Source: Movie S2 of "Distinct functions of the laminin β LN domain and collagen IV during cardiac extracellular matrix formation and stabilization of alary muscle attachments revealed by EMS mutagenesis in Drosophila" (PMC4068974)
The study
The authors use chemically induced mutations in Drosophila to study how extracellular matrix components contribute to the embryonic heart (dorsal vessel), the pericardial cells beside it, and the alary muscles that link it to the lateral epidermis.

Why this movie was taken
It is the mutant counterpart of a wild-type recording. One living embryo, homozygous for LanB1 S0733 (a point mutation in the LN domain of the laminin beta chain), is filmed during stages 15 to 17, when the heart tube forms. Green: Hand-GFP in cardioblasts, pericardial cells, lymph gland and nuclei of the circular gut muscles; tinC*-GFP also labels cardioblasts. Red: org-1-SM-RFP in alary muscles and some other body muscles, and HLH54F-LVM-RFP in longitudinal gut muscles. Single panel, anterior probably left. Confocal stacks of about 20 planes, 3 µm apart; the clock, apparently h:min, runs from 00:00 to 08:00, so about 3 min per frame (the methods say about 2 min). No scale bar. White arrowheads and arrows are the authors' marks.

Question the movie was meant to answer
How do cardioblasts, pericardial cells and alary muscles move and lie relative to one another over time in this mutant?

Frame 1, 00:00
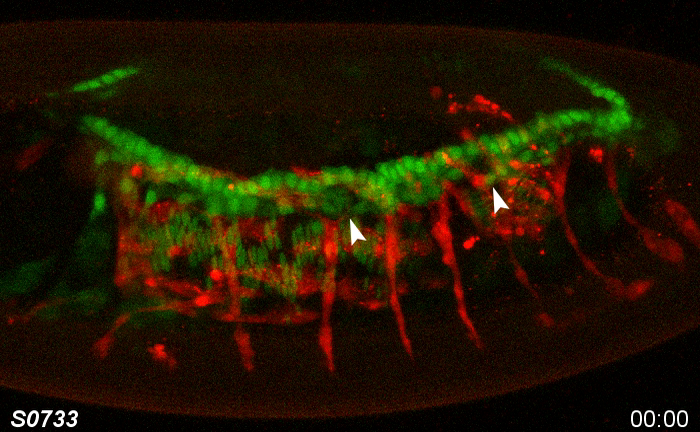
The Drosophila heart is being assembled from two rows of cardioblasts, which ride dorsally with the closing epidermis, meet at the midline and enclose a lumen. Pericardial cells travel alongside, and segmental alary muscles, each a thin multinucleate fibre, tether the heart region to the lateral epidermis. In other work, laminin, an αβγ trimer, has been shown to be a founding component of basement membranes; its LN domains link trimers into a network that integrins and other matrix proteins can bind. The S0733 mutation alters the β-chain LN domain, so the movie tests whether these tissues stay together under movement and muscle tension when that network is probably faulty.

The rows have not yet met. The near cardioblasts form a nearly continuous file of bright Hand-GFP cells that bows ventrally at mid-body, while the opposite row shows only at its two ends, as expected with the dorsal side still open. Larger, dimmer cells just ventral to the file, including those at the mid-body arrowhead, are probably pericardial cells and still lie close to it. The org-1-RFP alary muscles already span from epidermis to heart region, so specification and early outgrowth have succeeded. Beneath, gut muscle nuclei stand in columns. No clear detachment is visible yet.

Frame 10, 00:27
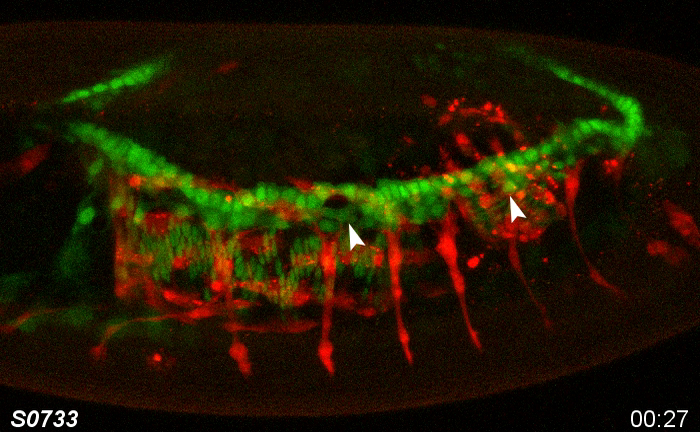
Pericardial cells begin to come away from the cardioblasts at one mid-body site, the first sign here of a failing connection. By 00:12 a dark slit opens between the cardioblast file and the dimmer cells at the arrowhead, and it widens through 00:27. The cardioblasts above stay in one continuous file, so contacts within the row hold while the link to the pericardial cells gives way. A weakened laminin network would probably do this by leaving too little shared matrix to hold the two cell types together as the tissue is stretched. The alary muscle close by still spans to the epidermis, and its pull could help open the gap, although tension is not measured here. A fluid pocket or unlabelled cell in the space remains possible.

The near row has not visibly advanced toward the midline at mid-body. More of the opposite row is visible anteriorly, which could reflect closure or slight embryo rotation. At the posterior arrowhead no comparable gap is clear.

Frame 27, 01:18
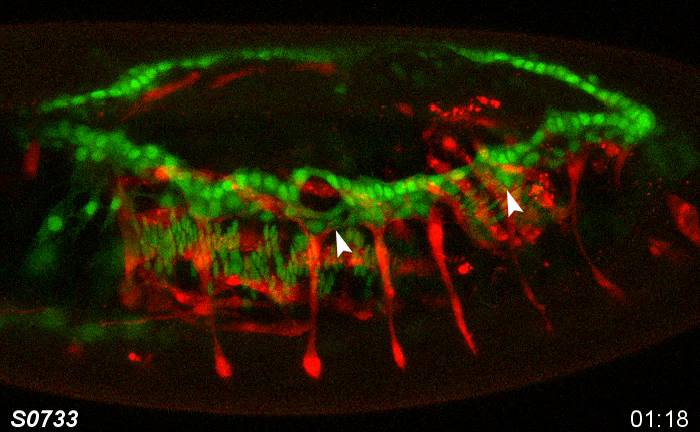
The mid-body breach between cardioblasts and pericardial cells keeps growing, from a slit into a large rounded opening, while both cell types stay joined within their own layers. From about 00:54 the cardioblasts over it begin to arch dorsally, and by 01:18 they form a thin, stretched but unbroken bridge. The pericardial cells below are drawn into a slender sling. The nearby alary muscle splays its dorsal end into this sling, with a fine strand running toward the next muscle, so it seems to hold on to the pericardial side. Cardioblasts moving dorsally and muscles anchoring ventrally would pull a weakly glued interface apart, probably explaining the steady widening. RFP inside the opening may be deeper muscle seen through it; the smooth outline still allows a fluid pocket or unlabelled cell.

The opposite row is now visible along most of its length, with muscle beneath it, but the rows remain far apart at mid-body, and slight rotation may contribute. The posterior arrowhead site still shows no clear gap.

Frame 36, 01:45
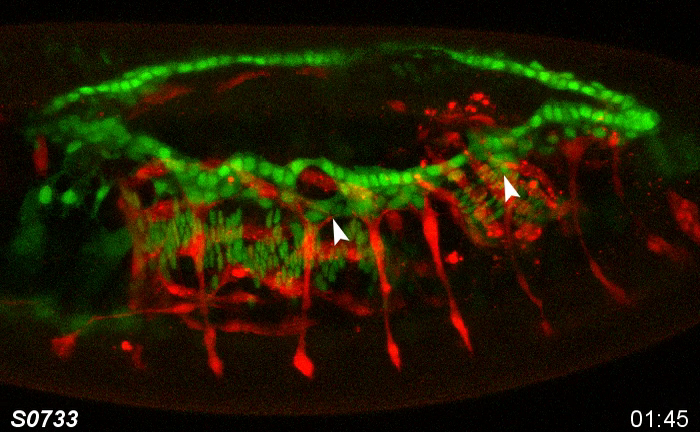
The mid-body breach stops growing and travels dorsally with the surrounding tissue. Its rim keeps about the same size from 01:18 to 01:45, while the near cardioblast file and the pericardial sling shift toward the midline together. The remaining contacts at the ends of the opening therefore still transmit movement between the two layers. A few strong attachments may now carry the load, although a fluid pocket or unlabelled cell of fixed volume would also hold its size. This weakens my earlier picture of steady pulling apart: cardioblast advance alone need not widen the gap.

The alary muscle stays attached to the sling, and its fine strand to the next muscle now shows as a clear arch. Its dorsal end rises with the heart tissue while its epidermal end barely follows, so the fibre probably lengthens slightly.

The rows draw closer posteriorly, where they already converge, but stay widely separated at mid-body. The posterior arrowhead site still shows no clear gap.

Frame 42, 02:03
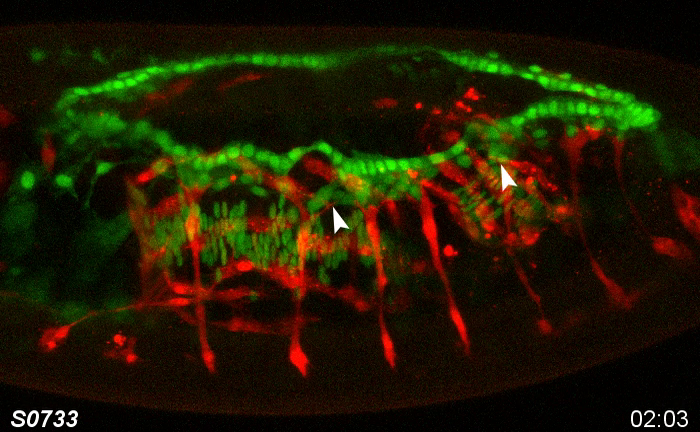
The mid-body breach widens again after its pause, by about a third in area since 01:45, as the cardioblasts above it outpace the pericardial cells below. The cardioblast bridge rises roughly three times as far as the opening's lower edge and changes from a rounded arch to a thinner, more pointed tent by 02:03. It remains unbroken, so adhesion within the row still exceeds adhesion to the pericardial side. A fixed-volume pocket or cell now looks less likely, though a growing fluid space remains possible.

The pericardial sling also begins to part at its front. Its cells gather into a wedge under the posterior half of the breach, drawn out toward the splayed end of the alary muscle, while only a faint Hand-GFP rim is left at the anterior lower corner. The strand from this muscle to the next persists. The muscle's dorsal end again rises more than its epidermal end, so it probably keeps stretching and resisting, although force is not measured.

The near row continues toward the midline, while the opposite row barely shifts, perhaps because of the oblique view. The rows converge further posteriorly; the posterior arrowhead site still has no clear breach.

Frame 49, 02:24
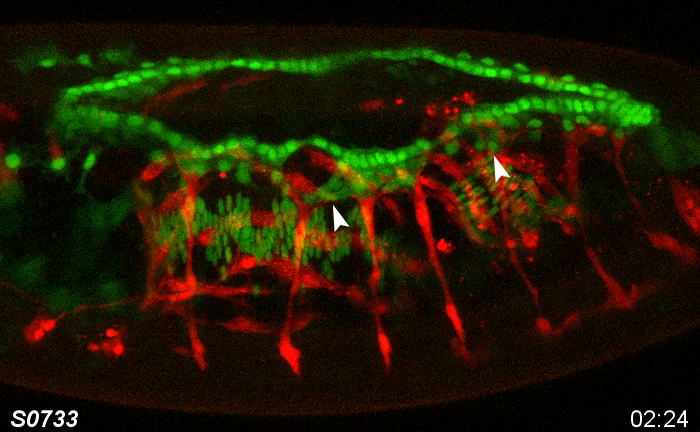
The mid-body breach keeps widening and at 02:24 is the largest so far, about a third bigger in area than at 02:03. It extends along the heart and at its front lower corner, where the pericardial sling has thinned to a faint rim, while the cardioblast bridge stays unbroken and rises a little more than the lower edge. Pericardial cells that no longer span the front of the breach probably restrain it less, leaving the surviving contacts mainly at its posterior edge.

The near cardioblast row meanwhile advances most toward the midline behind the breach. Next to the posterior arrowhead, its ventral sag straightens, and the stretch converging on the opposite row extends further forward. Heart closure therefore continues locally in this mutant, probably because cardioblasts stay joined to each other and to the closing dorsal tissue. The pericardial cells at that arrowhead do not keep up: they now hang about one and a half times as far below the row as at 01:18. This looks like a milder loosening of the same kind of contact, although dim signal between them and the row prevents calling it an open gap.

The alary muscles on either side of the mid-body breach keep their epidermal anchors. Their dorsal ends stay splayed beneath the pericardial cells, and the fine strand joining them now runs straighter, perhaps under tension. This fits muscle attachment to the pericardial side outlasting the cardioblast–pericardial bond.

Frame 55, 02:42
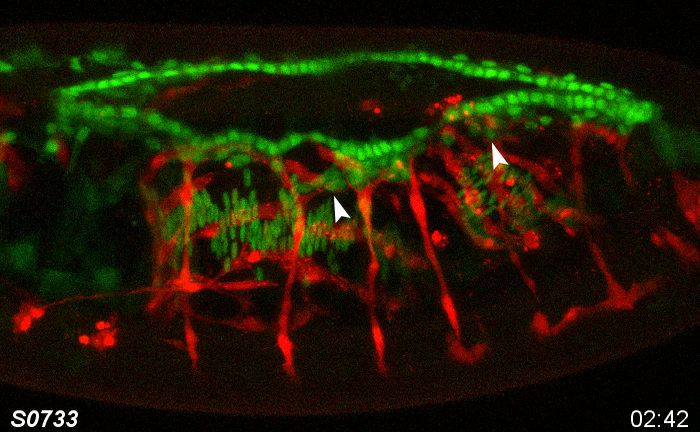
The mid-body breach begins to close while the near cardioblast row keeps moving toward the midline, because the pericardial cells below now rise faster than the bridge above. The opening's lower edge climbs about twice as far as its top, so it flattens and loses about a fifth of its area since 02:24. This argues against steady tearing: the remaining edge contacts, perhaps with the alary muscle ends beneath the pericardial cells, probably transmit the dorsal movement. The bridge stays unbroken. Slight embryo rotation may add to the apparent rise.

The alary muscles hold both ends. Dorsal ends of the two muscles just anterior to the breach now appear linked by a clearer arch beneath the heart, over a dark space as the gut muscle nuclei shift below. The muscle behind the breach shows a broader epidermal foot, perhaps a spreading attachment, unless rotation exposes it.

Posteriorly the gap between rows narrows a little. The pericardial cells at the second arrowhead, which hung low at 02:24, begin to draw closer to the row again.

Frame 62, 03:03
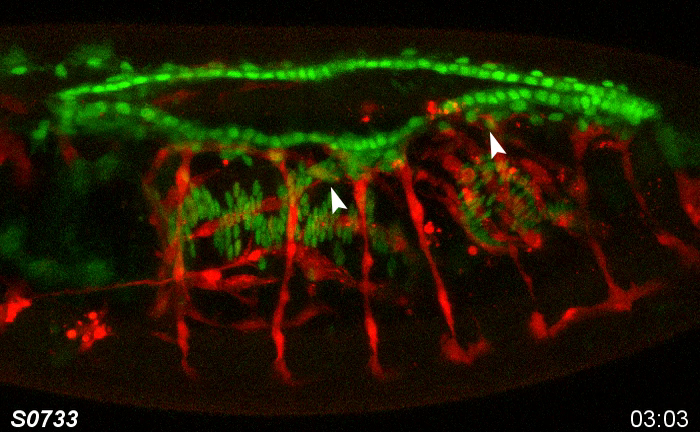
The mid-body breach keeps closing, and faster, because the pericardial cells below go on rising while the cardioblast bridge's peak hardly advances. The cardioblasts on either side catch up, so the tent flattens into a nearly straight row and the opening beneath becomes a lower gap with roughly two fifths less area than at 02:42. Separation of the two layers here is therefore partly reversible. Probably the surviving edge contacts and the elasticity of the stretched tissue draw the layers back together, although a shrinking fluid pocket is possible. Closer apposition does not show that adhesion has been restored.

The alary muscles keep both anchors, and those flanking the breach become thinner and slightly longer, so they appear to yield as the heart rises rather than let go. Their fine strand beneath the pericardial cells persists.

The rows draw closer at mid-body, mainly through the opposite row's apparent approach, but its shift resembles that of other dorsal structures, so slight embryo rotation may contribute. At the posterior arrowhead the pericardial cells lie closer to the row again, without a breach.

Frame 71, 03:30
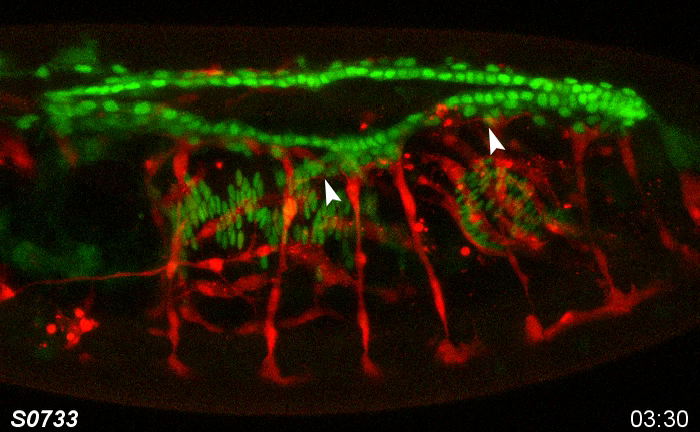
The heart keeps closing at mid-body, now mainly because the opposite cardioblast row comes in: its arch flattens toward the midline while the near row's lowest point barely moves. Both rows stay unbroken, so cohesion within each row still supports closure, although slight embryo rotation may contribute to the apparent approach.

The breach keeps shrinking, but this time the cardioblast bridge loses the last of its tent shape and settles into a smooth slope, while the pericardial sling rises only a little. That fits a relaxing, elastic bridge better than active repair. Pericardial cells remain clumped beneath the cardioblasts at the posterior edge and strung out toward the alary muscle in front, so normal apposition has not returned.

That muscle keeps both anchors, and a rounded swelling becomes distinct along its dorsal half, probably cytoplasm gathered around a nucleus as the fibre thins on either side. At the posterior arrowhead, a fine RFP strand now stands out beneath the heart as gut signal recedes, still without a clear breach.

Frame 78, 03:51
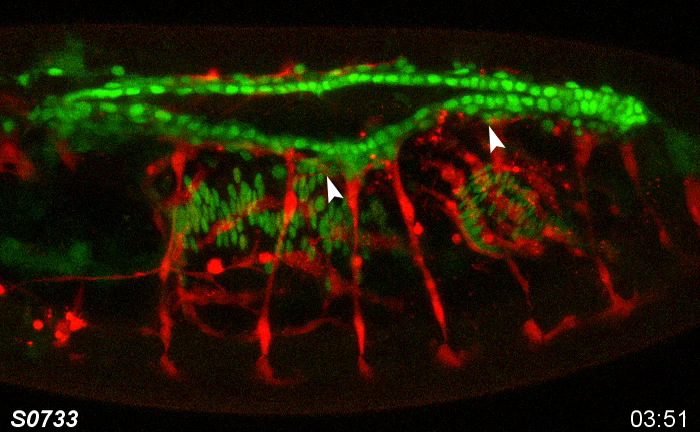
The near cardioblast row stalls at mid-body, where the pericardial cells behind the old breach keep it tethered to an alary muscle. Its curve sharpens into a shallow V over these cells, and the clump tapers into a cone pointing at that muscle's dorsal end. The muscle is probably resisting closure through a surviving adhesion, so the link here still carries load even though the interface just in front had failed. Only a narrow slit remains of the breach, and the cardioblasts stay in one unbroken file.

The gap between rows narrows chiefly because the opposite row shifts inward, most clearly anteriorly. More RFP-labelled muscle now appears beyond that row, so slight rotation probably contributes, and may also explain the near row's tiny ventral dip.

All flanking muscles keep both anchors. Toward the posterior, the RFP bridge between two epidermal feet thins and breaks up, perhaps through retraction or loss from the imaged depth. The posterior arrowhead site shows no clear breach.

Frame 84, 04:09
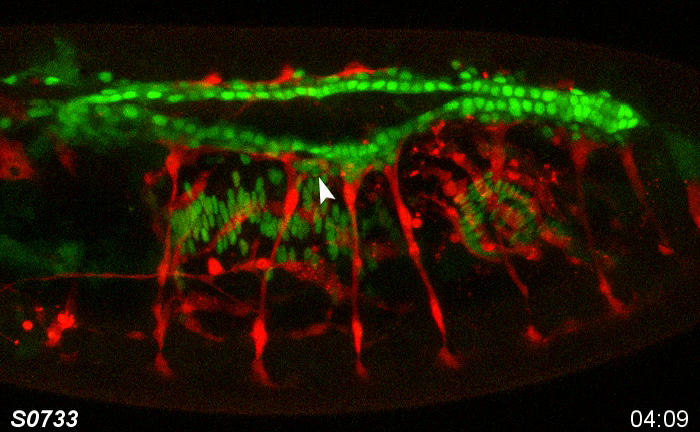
The opposite cardioblast row keeps coming in while the near row stays held at mid-body, so the rows close slowly and asymmetrically. Peaked RFP-labelled muscle ends now stand out along the opposite row, and the posterior heart also shifts ventrally, so rotation probably contributes. Posteriorly the rows lie slightly closer. The cardioblast tip also starts to draw anteriorly, ahead of the last alary muscle's dorsal end, which hardly follows.

At the tethered site, the cardioblasts flatten from a V into a smoother curve, while the pericardial clump stays on the muscle ends as a broader, less pointed mass. The cardioblasts are probably relaxing or slipping over these cells, which would ease the load I inferred at 03:51. A thin slit still separates the two layers in front of the clump, so the breach has narrowed without sealing.

All flanking alary muscles keep both anchors, and RFP still arches between two of them beneath the pericardial cells. Further back, the remnant linking two epidermal feet fades further, through retraction or a change in depth.

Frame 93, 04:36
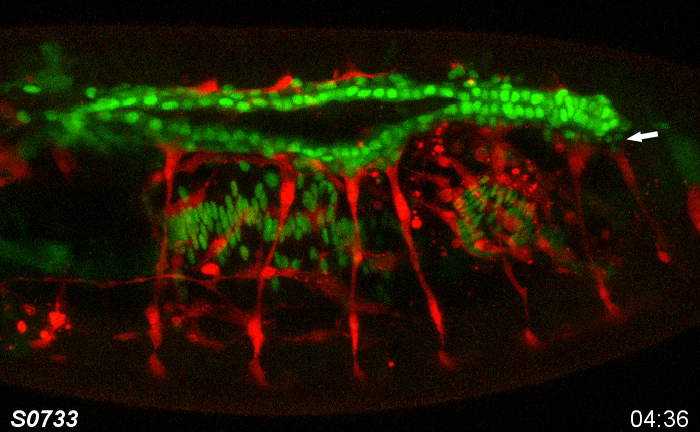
The posterior end of the heart is now pulling forward relative to the last alary muscle, putting a second cardioblast–pericardial connection under strain. The cardioblast tip draws steadily anteriorly and looks blunter, while that muscle's epidermal foot barely moves and its dorsal end follows only slightly. Small, dim Hand-GFP cells, probably pericardial, lie beneath the tip at the new arrow, between heart and muscle. They may be staying with the muscle as the cardioblasts move off, which would resemble the first breach. An open gap is not yet clear, and rotation could be exposing cells already there.

At mid-body, the old slit becomes hard to resolve as cardioblasts and pericardial clump lie close together. RFP overlaps the clump and joins the neighbouring muscle ends, so muscle still seems to hold the pericardial cells, though overlap in depth is possible.

Both rows remain continuous and the gap narrows slightly, again mainly through the opposite row's apparent approach, while the near row stays held back.

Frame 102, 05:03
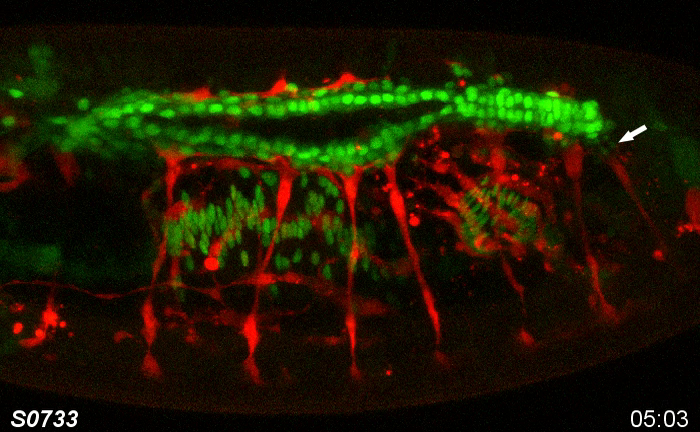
The cardioblasts at the posterior tip of the heart keep withdrawing anteriorly from the last alary muscle. The tip moves further than the muscle's dorsal end, while the epidermal foot barely shifts, so the space at the arrow widens. A few small, dim Hand-GFP cells, probably pericardial, remain in it, and the muscle's dorsal end tapers toward them, thinner and fainter. This strengthens the reading that the cardioblast side of the link is giving way while muscle and pericardial cells stay associated, as at the first breach. Weak laminin-dependent adhesion probably underlies both, but loss of the muscle from the imaged depth could mimic thinning.

At mid-body, the opposite row moves steadily inward while the near row's low point hardly changes, narrowing the space between them. The RFP-labelled muscle ends beyond the opposite row shift with it, so rotation may still contribute. The near row remains unbroken, its pericardial clump still seated on the muscle ends, with no reopening of the old breach. Muscles there keep both anchors.

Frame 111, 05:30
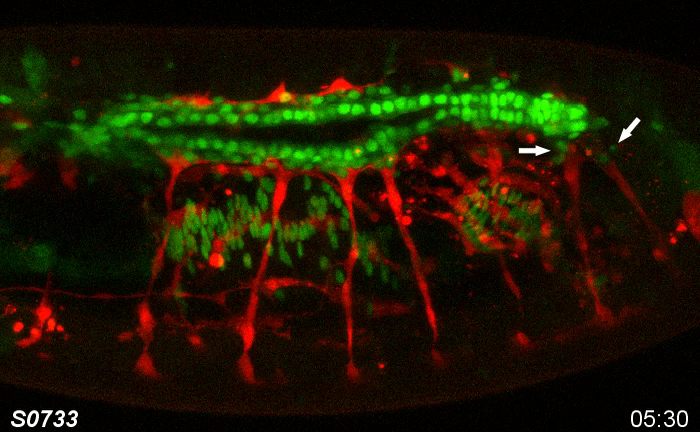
The posterior tip of the heart keeps drawing anteriorly, and a second weak connection shows up beside the next-to-last alary muscle. A small group of dim Hand-GFP cells, probably pericardial, now hangs below the cardioblasts at the new arrow, next to that muscle's dorsal end, which barely moves. Other dim cells stay near the last muscle, whose tapered end no longer visibly reaches the cardioblasts, so the space there is wider. The cardioblasts are probably sliding off cells held back by muscle, although rotation could be exposing some of them. Both muscles keep their epidermal ends.

At mid-body the gap narrows because the opposite row advances while the near row's low point stays put. This time the opposite cardioblasts move more than the muscle peaks behind them, and Hand-GFP cells, probably pericardial, stand out between the two. Rotation alone is therefore a weaker explanation, and real closure more likely. The near row's pericardial clump remains on its muscle ends, with no reopened breach.

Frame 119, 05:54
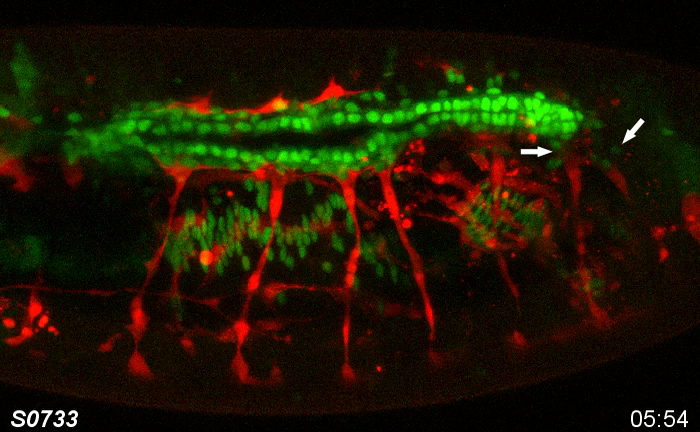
The last alary muscle fades through its middle at 05:51–05:54, leaving a short dorsal stub below the posterior pericardial cells and RFP near its foot. The fibre was traceable until just before, and neither its dorsal end nor its foot jumps as it fades, so a rupture with recoil looks unlikely. Its neighbour also dims along its length, which makes loss from the imaged depth the better reading. A cluster of rounded RFP bodies near the foot is not a muscle remnant: it travels in from the posterior body-muscle side during the same minutes, perhaps as a blood cell carrying debris. The cardioblast tip draws back only slightly more, and the dim cells at both arrows stay behind with the muscles, so the weak point remains the cardioblast side.

At mid-body the lumen-side gap narrows as the opposite row moves inward and the near row stays held over its pericardial cells. This time the muscle peaks behind the opposite row move about as far as its cardioblasts, so my 05:30 case against rotation weakens. The near-side muscles there keep both anchors, with no reopened breach.

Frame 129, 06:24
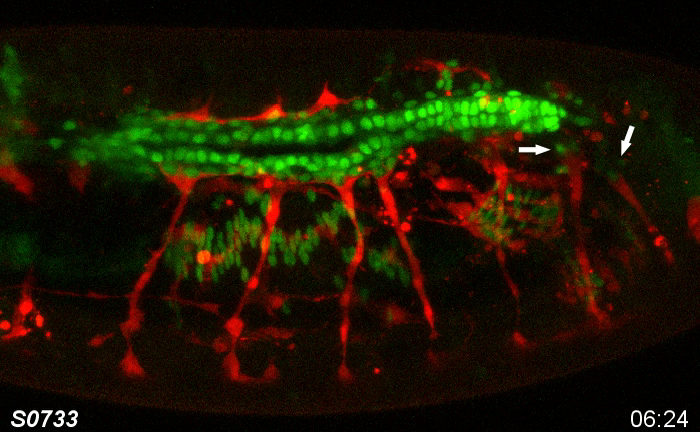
The last alary muscle still spans to the epidermis. RFP reappears along its whole length by 05:57, within one frame, and stays traceable to the beads near its foot through 06:24. That is too quick for regrowth, so the earlier fading was a change of imaged depth. The weak point is the heart side. The cardioblast tip withdraws further anteriorly, while this muscle's dorsal end, still capped by dim, probably pericardial, cells, shifts slightly the other way. A second dim group stays beside the next-to-last muscle. Muscle and pericardial cells thus seem to hold together as both lose the cardioblasts, as expected if laminin-dependent adhesion fails there.

At mid-body the gap narrows slightly, but both rows and the muscle ends all drift ventrally, and RFP with Hand-GFP cells emerges beyond the posterior opposite row. Rotation therefore probably explains most of the shift. The near-side muscles keep their anchors, and the old breach stays closed.

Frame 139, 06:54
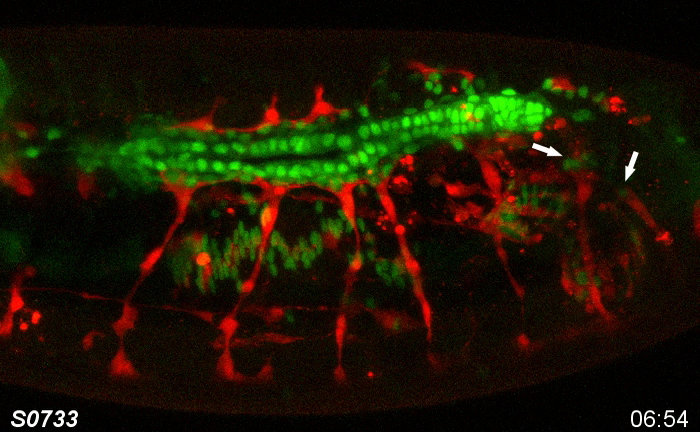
The posterior cardioblasts are separating further from the tissue held by the last two alary muscles, and both sides now move. The heart tip draws slowly anteriorly, while the dim Hand-GFP cells at the first arrow, probably pericardial, shift posteriorly and ventrally with the dorsal end of the next-to-last muscle. Cells and muscle moving as a unit supports failure on the cardioblast side, probably from weak laminin-dependent adhesion; released muscle may be recoiling. The last muscle's dorsal end also moves away and its visible span shortens, through contraction or loss from the imaged depth.

Across the midline, small Hand-GFP cells string out between RFP-labelled muscle pieces, spaced from the posterior cardioblasts, so detachment may be bilateral.

At mid-body the opposite row moves in more than the near row, narrowing the gap. Its muscle peaks lengthen into spires whose tips barely shift, as if stretched between moving heart and fixed anchors, although rotation could expose more of each fibre. The near-side muscles keep their anchors.

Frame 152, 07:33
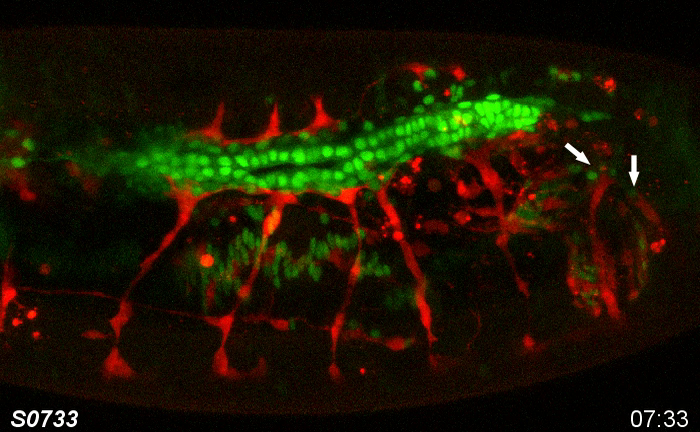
The heart is now closing at mid-body like a zipper. Cardioblasts of the two rows come together first at the anterior end of the remaining gap, which shrinks to a short lens between unbroken files, so cardioblast–cardioblast contact still forms in this mutant. The opposite row makes most of the movement. Behind it, the alary muscle bases move inward more than the tips, drawing the muscles into taller spires; they are probably stretching while attached at both ends, though rotation may expose more fibre. The near-side muscles keep their anchors.

The posterior failure widens. The heart tip draws anteriorly while the dorsal ends of the last two alary muscles shift posteriorly. The dim, probably pericardial, cells at the first arrow spread from a clump into a string: one stays by the muscle end, another lags toward the heart. Links among these cells may therefore also be yielding, refining my 06:54 picture of cells and muscle moving as one unit. Behind the tip, a Hand-GFP body resolves into two nuclei lying end to end, with a faint strand running back to the heart. They may be cells drawn out as the tip leaves them, though their identity is unclear.

